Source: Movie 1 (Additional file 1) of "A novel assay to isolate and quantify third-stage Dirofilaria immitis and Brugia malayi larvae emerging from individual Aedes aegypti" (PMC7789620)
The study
The authors infect mosquitoes with filarial nematodes by membrane-feeding them blood containing microfilariae. They develop a way to count, mosquito by mosquito, the infective third-stage larvae (L3) able to leave the insect when it is warmed to 37 °C, as it would be on a mammalian host.

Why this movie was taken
It accompanies the introduction to the parasite's life cycle in the vector. It shows the proboscis of an Aedes aegypti of the susceptible Black Eye Liverpool strain (Ae. aegypti S), 14 days after infection with Dirofilaria immitis, the canine heartworm. It is a single-panel colour view; no fluorescent marker or stain is mentioned, so colours do not report a label. The view is closer in the last frame than in the first, so apparent size is not constant through the movie. Microscope, temperature, frame interval and scale are not stated, and no clock or scale bar is printed. Whether the mosquito is intact is also not stated.

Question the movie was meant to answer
Can parasite larvae be seen in the proboscis of an infected mosquito at this time, and if so, where are they and what do they do?

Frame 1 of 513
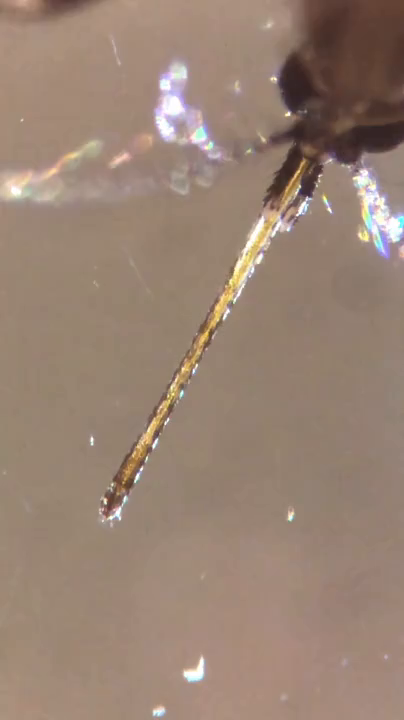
The system is a mosquito mouthpart that a parasitic worm can use as its exit route. The proboscis runs from the head to the paired labella at its tip, flanked at its base by the short, pale-tipped maxillary palps of a female *Ae. aegypti*. Its outer sheath, the scaly labium, is a hollow extension of the haemolymph-filled body cavity and cradles the needle-like stylets. During biting the stylets pierce skin while the labium bends back outside it.

From other work, ingested *D. immitis* microfilariae enter the Malpighian tubules, develop there to L3 over roughly two weeks, then break out and travel through the body cavity to the head and proboscis (PMC4382832). At a blood meal the labial tip ruptures, and larvae expelled in a droplet of haemolymph enter the host through the bite wound (PMC10141906). At day 14 in a susceptible strain, some could have arrived, and the movie asks whether they have.

For now the proboscis is extended and straight, with no worm outside it or at its tip. A translucent strip between the dark scales runs almost its full length, probably thinly scaled labial cuticle or the stylet bundle in its groove. I cannot distinguish a larva within it, but a slender worm lying lengthwise could be hidden, so motion will be the better test.

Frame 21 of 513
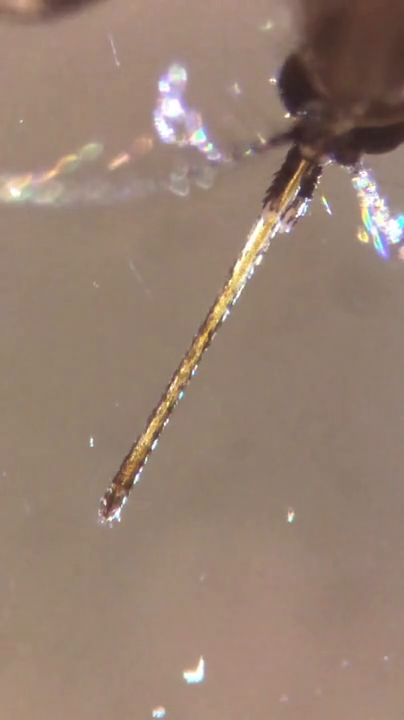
Something inside the labium is already shifting slightly while the mosquito's mouthpart holds still. The labium stays straight, the palps keep their position and the labella remain closed around a tip with no worm at it. Beyond the palps, though, the grain of the translucent strip changes about twice as much as the scales and glints beside it, and the difference builds up over many frames rather than reversing at once. Between the palps the strip varies much less.

A larva stirring in the haemolymph beneath thin cuticle would do this without moving the wall. The changes are small in this distant view, and I can follow no worm outline or end, so larval movement is a possibility rather than a finding.

The mosquito's stillness is useful, though it was probably immobilised or dead. With its own muscles not visibly moving the mouthparts, a disturbance confined to the inside of the labium points more toward a parasite.

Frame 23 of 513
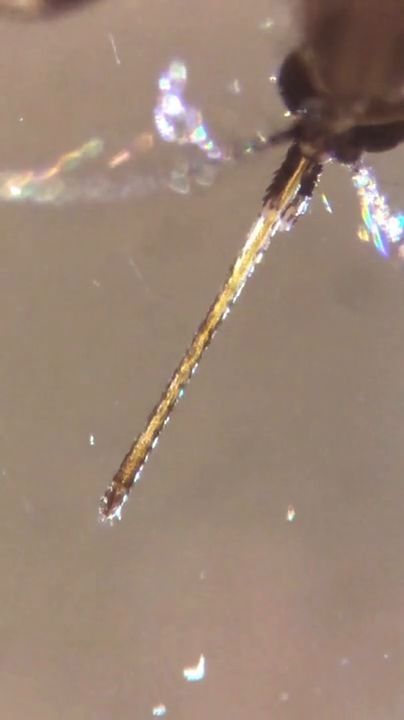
The mosquito and any parasite inside its mouthparts show no real change across these two frames. The labium keeps its straight line, the palps stay against its base, and no worm lies at the labella. The proboscis briefly loses sharpness and then looks as it did before. Because that softening also takes in the palps, where no larva would be expected to make the whole surface shift, it is an imaging lapse rather than a worm moving beneath the cuticle.

The interval is too short to tell an empty labium from one holding a resting larva. From other work, *D. immitis* L3 are roughly a millimetre long, perhaps half the length of this proboscis, so an active one should shift a long stretch of the labium's contents. No such travelling displacement is visible yet.

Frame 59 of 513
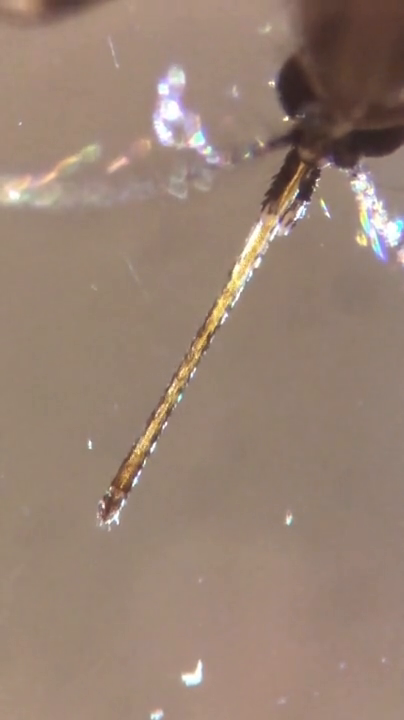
The contents of the labium keep rearranging behind a passive wall over these 36 frames, and no larva leaves. The labium stays straight, the labella stay closed with nothing emerging between them, and the palps hold their position. The small displacement of the proboscis is shared by the head and surroundings, so it is drift of the view rather than mosquito muscle.

Measured against the fixed scales, the grain of the translucent strip changes roughly twice as much as the wall, from just beyond the palps to the labella. Behind the labella, the border between the paler shaft and the darker end segment alters its outline. A larva bending in place could do this, since no bend or bulge progresses toward the tip.

The base of the proboscis is worth watching because a larva coming from the head must pass there. Between the palps, the fine bright and dark lines change slightly in contrast, with nothing travelling through them. Any larva that is active has therefore probably already reached the labium. I still cannot trace a body.

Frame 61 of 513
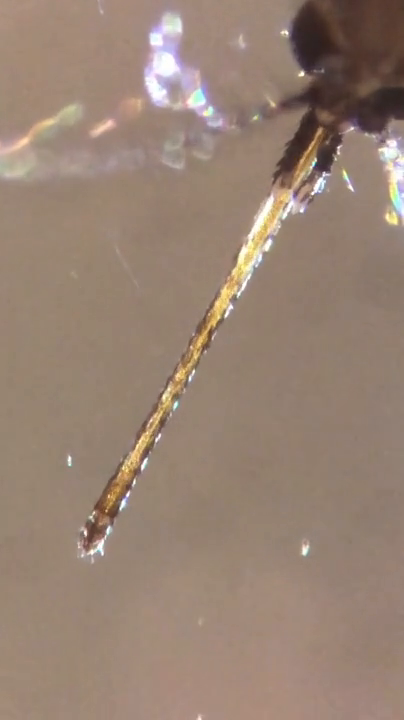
The mosquito's mouthparts and any larva within them show no biological change over these two frames. The proboscis has not lengthened or swung: it looks longer only because the view is closing in, as the palps, head and surrounding specks all enlarge and spread apart together. A labium of stiff, scaled cuticle would not be expected to stretch like this, and a worm pushing inside it would bulge or bend one stretch rather than enlarge everything in proportion.

The labium remains straight, its pale inner strip keeps the same pattern from between the palps to just short of the labella, and no worm protrudes from the tip. The closer view helps the search, because a larva is probably only a small fraction of the labium's length in width. From here, movement has to be judged against the labium's own scales and edges, which a worm inside would shift past while they stayed put.

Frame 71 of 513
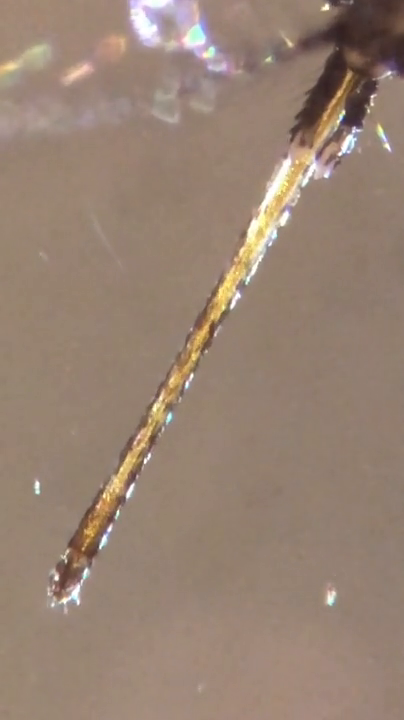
The labium remains closed and still while its contents continue to shift over these ten frames, as a larva flexing inside it might cause. The view is still closing in, so the proboscis enlarges together with the palps and nearby specks. Measured against its own scales, the labium neither bends nor bulges. In the middle shaft, however, bright and dark patches within the translucent strip change shape, and the strip varies about twice as much as the scales beside it. Nothing travels from the palps toward the tip.

The closer view resolves fine projections on the labella, probably the sensory hairs with which a mosquito touches and tastes a surface, rather than worm ends, since they stay short and fixed. From other work, *D. immitis* larvae leave when the labial tip ruptures and haemolymph escapes with them (PMC10141906). No droplet or protruding worm is visible here, so nothing suggests a breach so far.

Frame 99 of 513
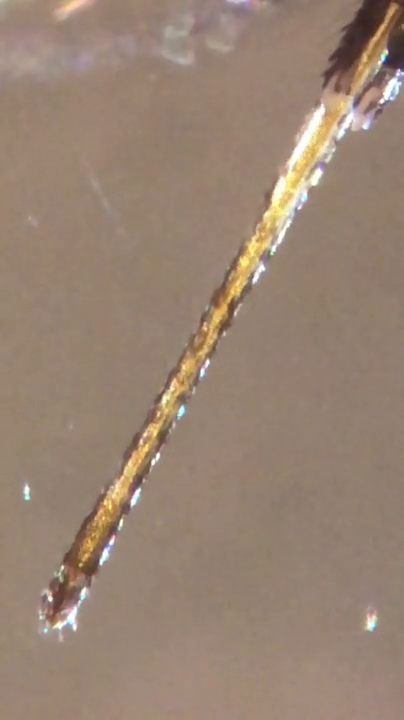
The labium stays closed and straight while the light and dark grain inside it keeps changing along its length, and no larva emerges. Just beyond the palp tips, where the labial wall looks most translucent, the grain smears briefly midway through the interval. The neighbouring scales soften and recover with it, so that moment is a focus lapse and not a worm rolling beneath the cuticle.

Outside that lapse, the interior of the shaft still varies about twice as much as its scales, from the palps to the labella. The labium's cavity normally holds muscles, tracheae and nerves bathed in haemolymph, so grain alone does not reveal a parasite. But these tissues should lie still if the labella do not move, and a larva flexing in place would disturb the light in this way.

I can follow no continuous outline or end. The head has now passed out of view, so an arrival could be caught only once the worm reached the palps.

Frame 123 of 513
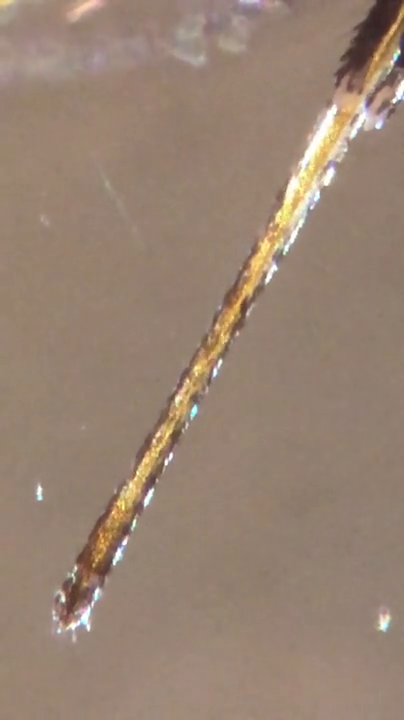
The contents of the labium are shifting along most of its length while the wall remains passive, as one or more larvae moving in the haemolymph would do. The wall stays straight and the labella closed, with no worm or haemolymph droplet at the tip. The sideways displacement is shared by the palps, labium and nearby specks, so it is not the mosquito swinging its mouthpart.

Just beyond the palps, the fine streaks in the translucent strip rearrange while the scale edges flanking them keep their order and stay fairly sharp. The middle shaft and the stretch behind the labella change to a similar degree, each about twice as much as the scales beside it, so I cannot single out one site. Between the palps the strip stays almost as steady as the wall.

The streaks fluctuate back and forth without a steady advance, and I can follow no worm outline or end. Reflection or image compression could add flicker, but neither should spare equally contrasted scales so consistently.

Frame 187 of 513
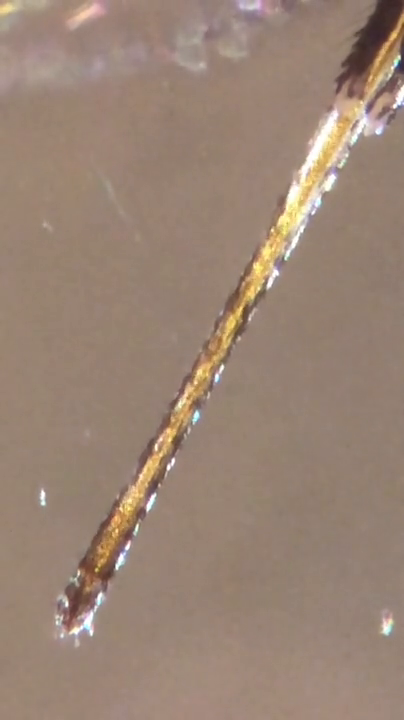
The contents of the mosquito's labium keep shifting behind a wall that stays still, which strengthens the case for a live larva inside. In the distal third, just behind the labella, bright and darker patches in the translucent strip change shape and place repeatedly, while the scales and glints along both edges keep their order. Nearer the head, about a fifth of the way from the palps to the labella, the grain also creeps slightly toward the tip, by roughly a tenth of the shaft's width, while the scales beside it move much less.

A slender worm flexing or sliding in the haemolymph would probably do this, by redirecting light through thin cuticle. The creep is brief and local, and elsewhere the patches come and go, which suits writhing in place better than a migration. Still, I can trace no complete worm outline, head or tail, and fluctuating reflections or compression could contribute. The labella remain closed with no worm or droplet, so there is no emergence.

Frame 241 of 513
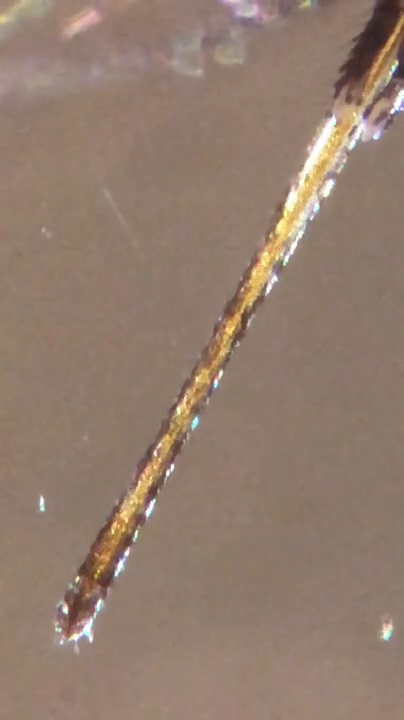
The contents of the labium keep shifting locally without progressing toward the tip, which fits a larva writhing in place better than one migrating out, though it doesn't prove a larva is there. In the distal third, the light and darker patches behind the labella change outline from moment to moment. The transition between the darker end segment and the paler shaft stays in roughly the same place, and a small glint next to the labella and the flanking scales hold still, so the outer wall itself is not moving.

The mosquito's own muscles are a possible alternative, since those in the labium work the labella. However, the labella neither open nor tilt, which makes that less likely. A worm flexing in haemolymph would probably redirect light this way, but I still cannot follow a body outline or end, and some flicker may come from compression. The tip remains closed, with no worm or droplet outside it.

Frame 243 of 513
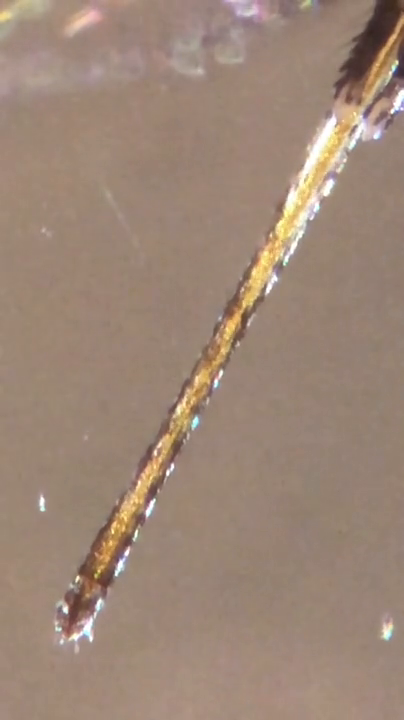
The labium and any larva inside it show no resolvable change over these two frames. The labella stay closed with no worm or droplet at the tip, the flanking scales keep their order, and the boundary between the darker end segment and the paler shaft stays where it was.

The grain of the translucent strip softens slightly, most clearly just beyond the palps, but it does so along much of the shaft at once, without a bend or edge changing position, and while the whole view changes in brightness. A single larva flexing in haemolymph should displace one stretch and leave its neighbours alone, so this is an imaging change rather than parasite movement. It differs from the earlier shifting of the contents, which built up over many frames while the scales beside it stayed steady. The interval is too short to show whether a larva is resting between bouts.

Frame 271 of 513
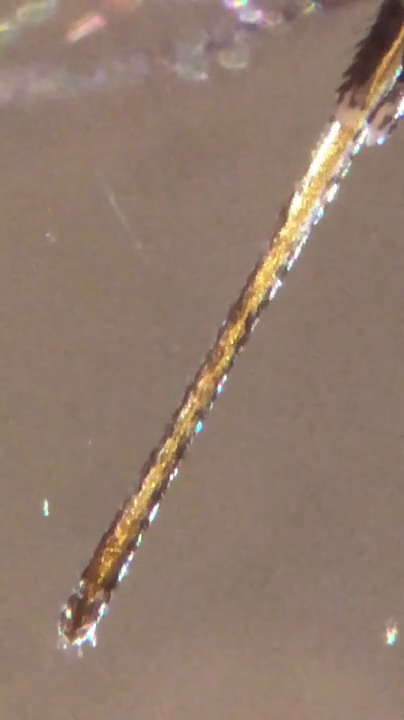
The contents of the labium keep rearranging locally, and any larva inside makes no movement along the shaft that I can follow. The small displacement is shared by the palps and surrounding specks, so the mosquito isn't swinging its mouthpart. The labella neither part nor tilt, and no worm or haemolymph droplet appears at the tip.

The clearest change is behind the labella. A bright patch lies nearly two shaft widths short of the labellar joint and keeps roughly that position, while the grain around it breaks up and a darker gap opens across the strip by the end. The strip here varies about twice as much as the scales beside it, as a larva flexing against the inner wall would make it do.

Part of the change is not biological. Late in the interval the light shifts on the scales and labella too, so the altered margin just beyond the palps is weak evidence. The distal rearrangement is the better sign of a live larva, still without a traceable body, and there is no migration or emergence.

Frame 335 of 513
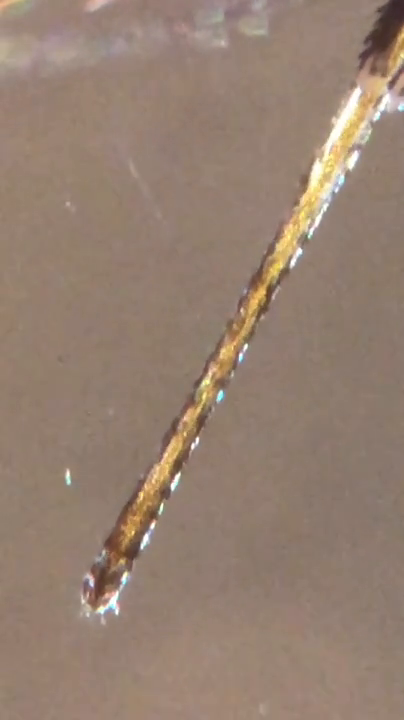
Part of the labium's contents now shifts toward the exit, the clearest directed movement so far and the kind a larva nosing down the labium would produce. Behind the labella, a bright patch in the translucent strip moves from nearly two shaft widths short of the labellar joint to about one, most of it in the first 30 frames. The grain around it slides the same way by about a tenth of the shaft's width, while the scales alongside barely shift. As the patch nears the joint, a small bright point at the end of the shaft dims, as if something had moved in front of it.

The view is almost still during the main advance, and the wall doesn't bend, so drift or mosquito movement would not explain it. I can't trace a worm's head or body, however, so a larva remains the probable cause rather than a seen one. The patch slows before the joint and doesn't enter the labella.

Just beyond the palps the strip becomes smoother late on, but the scales soften with it, so that is focus. The labella show no parting, droplet or worm, so there is no emergence.

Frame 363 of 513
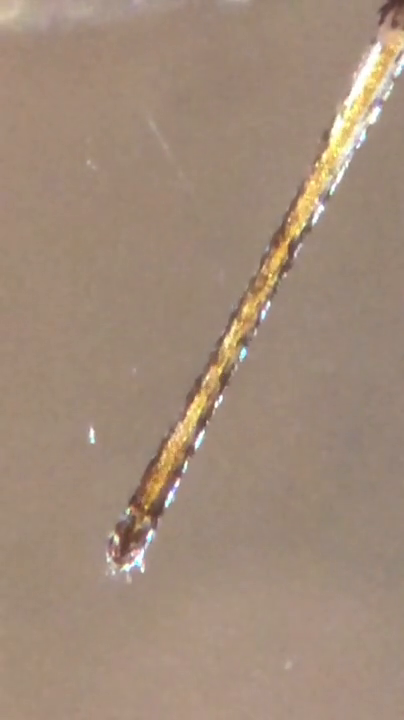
The contents of the distal labium, the last stretch a larva would occupy before leaving, keep shifting while the mosquito's own mouthpart stays passive. Behind the labella, a pale, grainy patch changes outline over several moments. By the end a smoother, brighter streak runs lengthwise in its place, while the flanking scales and glints keep their order. A larva rolling or flexing in the haemolymph could do this. Part of the lightening is shared with the background, so only the rearrangement counts, but it is about twice what the scales beside it show and builds up over several frames.

The streak has no traceable end and doesn't pass into the labella, so the tipward movement seen before has not continued to the exit. I can't call the streak a worm on its outline alone. The labella stay closed without a droplet or worm, and the proboscis's displacement is shared by nearby specks, so neither emergence nor mosquito movement is evident.

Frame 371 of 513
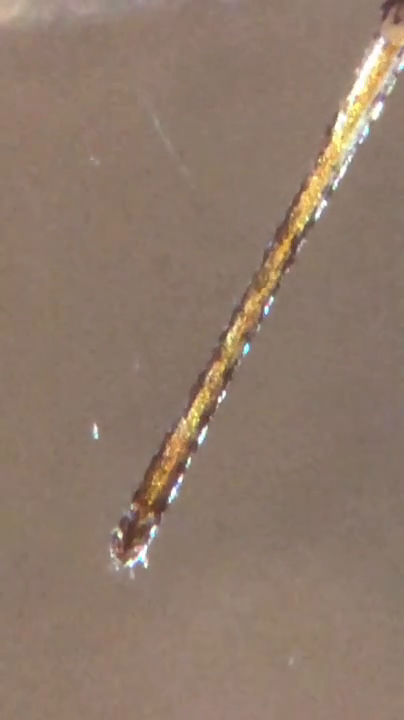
The labium stays closed and still while contents just behind the labella draw back slightly toward the head, as a larva pulling away from the tip would do. The grain there shifts headward by a small fraction of the shaft's width, and a darker edge moves back with it, while the scales alongside barely shift. The pale, grainy stretch shrinks, leaving a sharper transition between the brighter shaft and the darker end segment.

The whole view also darkens, so the darkening itself says nothing. The displacement does count, because it is confined to the inside of the distal labium. It runs opposite to the advance seen earlier, which suits a worm moving back and forth more than one migrating out. The lengthwise streak from frame 363 does not persist as a distinct outline, so I still have no traceable body.

No edge travels into the labella, which neither part nor tilt, and no worm or haemolymph droplet appears. The proboscis's slight displacement is shared by nearby specks, so neither mosquito movement nor larval emergence is evident.

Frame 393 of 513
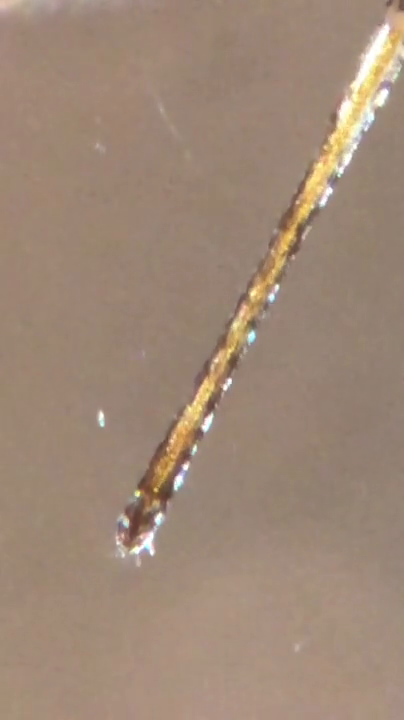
The distal labium's contents rearrange again without net movement, in keeping with a larva flexing in place. The sharp transition behind the labella persists for about ten frames, then softens as the grain of the shaft spreads into the darker end segment, and partly re-forms by the end. Meanwhile the flanking scales and glints keep their order. After the small headward shift there is no further retreat, so the larva, if that is the cause, has neither left this stretch nor returned to the joint.

No outline or worm end can be followed toward the tip. A glint on the labellar joint changes tint at the end but stays exactly where it was, and a second small bright point at the end of the shaft has held its place throughout, so both are probably cuticle rather than escaping haemolymph. The labella stay closed, and the proboscis's displacement is shared by nearby specks, so the mosquito isn't moving it.

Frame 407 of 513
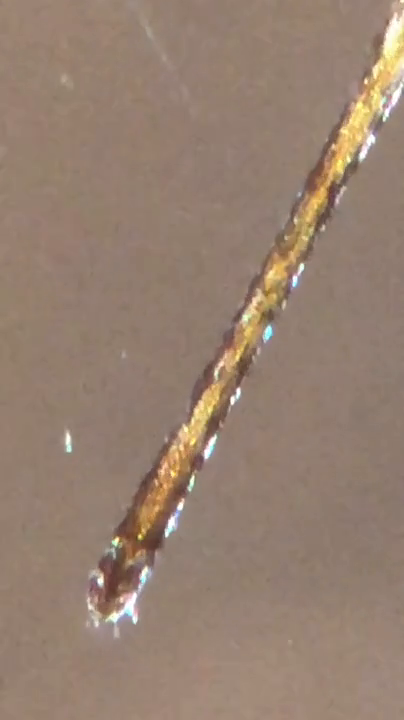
The labium stays closed and passive while the grain inside its distal end still changes a little, and no larva visibly moves toward the tip or leaves over these 14 frames. The proboscis grows longer and wider only because the view closes in again, spreading the nearby specks along with it. Measured against its own scales, the shaft neither bends nor bulges, and the labella keep their shape with no worm or droplet between their hairs.

The closer view resolves fine, oblique grain in the pale stretch behind the labella. Some of it probably belongs to the labial cuticle, so part of the flicker could be light catching the surface. But streaks within it brighten, fade and change outline while the scales and glints beside them stay put, which fits movement beneath the cuticle as well. No smooth body or worm end slides past the scales, so the larva itself remains unseen.

The bright points at the labellar joint keep their places throughout, so they are more likely glints from its cuticle than escaping haemolymph.

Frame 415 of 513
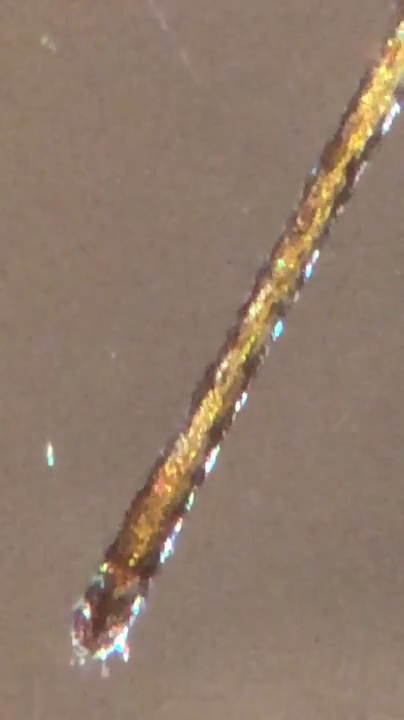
The contents of the distal labium rearrange again, and this time the change runs mostly one way, as a larva sliding or rolling beneath thin cuticle might produce. Just behind the labella, the fine oblique grain gives way to a duller, more even patch. Its boundary with the coarse bright grain becomes clearer farther up the shaft, and a small reddish glint appears there in the last few frames. The scales and glints along the edge keep their order, so the wall itself isn't bending.

If a worm is responsible, the change gives no sign of progress toward the exit. However, the patch has no traceable body or end, and the view is still closing in, so a slight change in how light strikes the cuticle could also shift the grain and create the glint. A larva remains possible but unconfirmed.

The two bright points at the labellar joint persist, supporting cuticle glints over haemolymph. The labella stay closed, with no worm or droplet among their hairs.

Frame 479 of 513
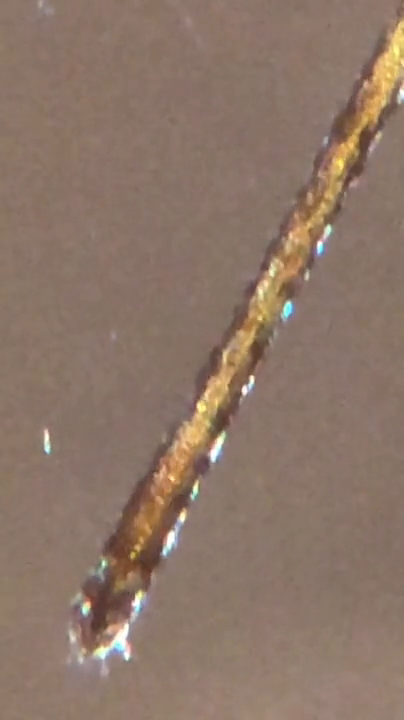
The contents of the labium shift repeatedly behind a wall that holds its shape, in both the middle shaft and, most strongly, just behind the labella, a pattern that points to a live larva flexing in the haemolymph. In the middle shaft a narrow bright streak runs lengthwise beside a darker patch, broadens as that patch changes shape, then narrows and curves again. Behind the labella the oblique grain returns and dulls again, so the change that ran mostly one way up to frame 415 has reversed.

Around frames 455 to 478 the grain behind the labella shifts slightly toward the head, while grain much nearer the head end of the visible shaft shifts toward the tip. The scales alongside do neither. Opposite shifts at two places are what bending would produce, by one long worm or by two, and they rule out a simple slide of everything inside.

I still can't trace a head or tail, and reflection from the grainy cuticle could contribute. A glint at one side of the labellar joint brightens and fades in place, probably cuticle catching the light. The labella stay closed, with no emerging worm or droplet.

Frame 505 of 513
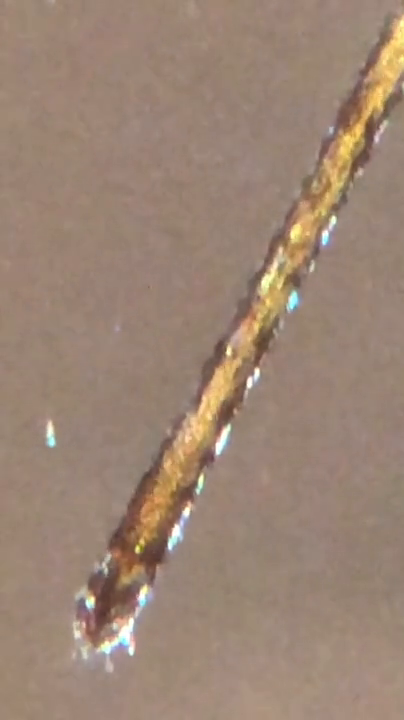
The contents of the distal labium keep rearranging behind a still wall, most simply explained by a live larva flexing in the haemolymph. Just behind the labella, a broad, dull patch brightens, narrows into a lengthwise streak, spreads again, and ends as a streak beside a warmer-toned patch. In the middle shaft the bright streak also changes its curve and its darker border. From other work, L3 reach about a millimetre in length and some 30 micrometres in width (PMC5319011), so one worm could span both stretches, though two are possible.

The order and shape of the edge scales barely change meanwhile, whereas the pattern behind the labella is repeatedly lost and remade, with nearly twice the variation of the wall beside it. Some glints at the labellar joint do vary in brightness, so the light is not perfectly constant, but a change of light alone would not rearrange the inside and spare the scales. I can't trace a head or tail, so the larva remains probable, not proven.

The back-and-forth pattern shows no net advance. The labella stay closed, with no worm or droplet, so the movie has shown probable activity inside the labium but no emergence.

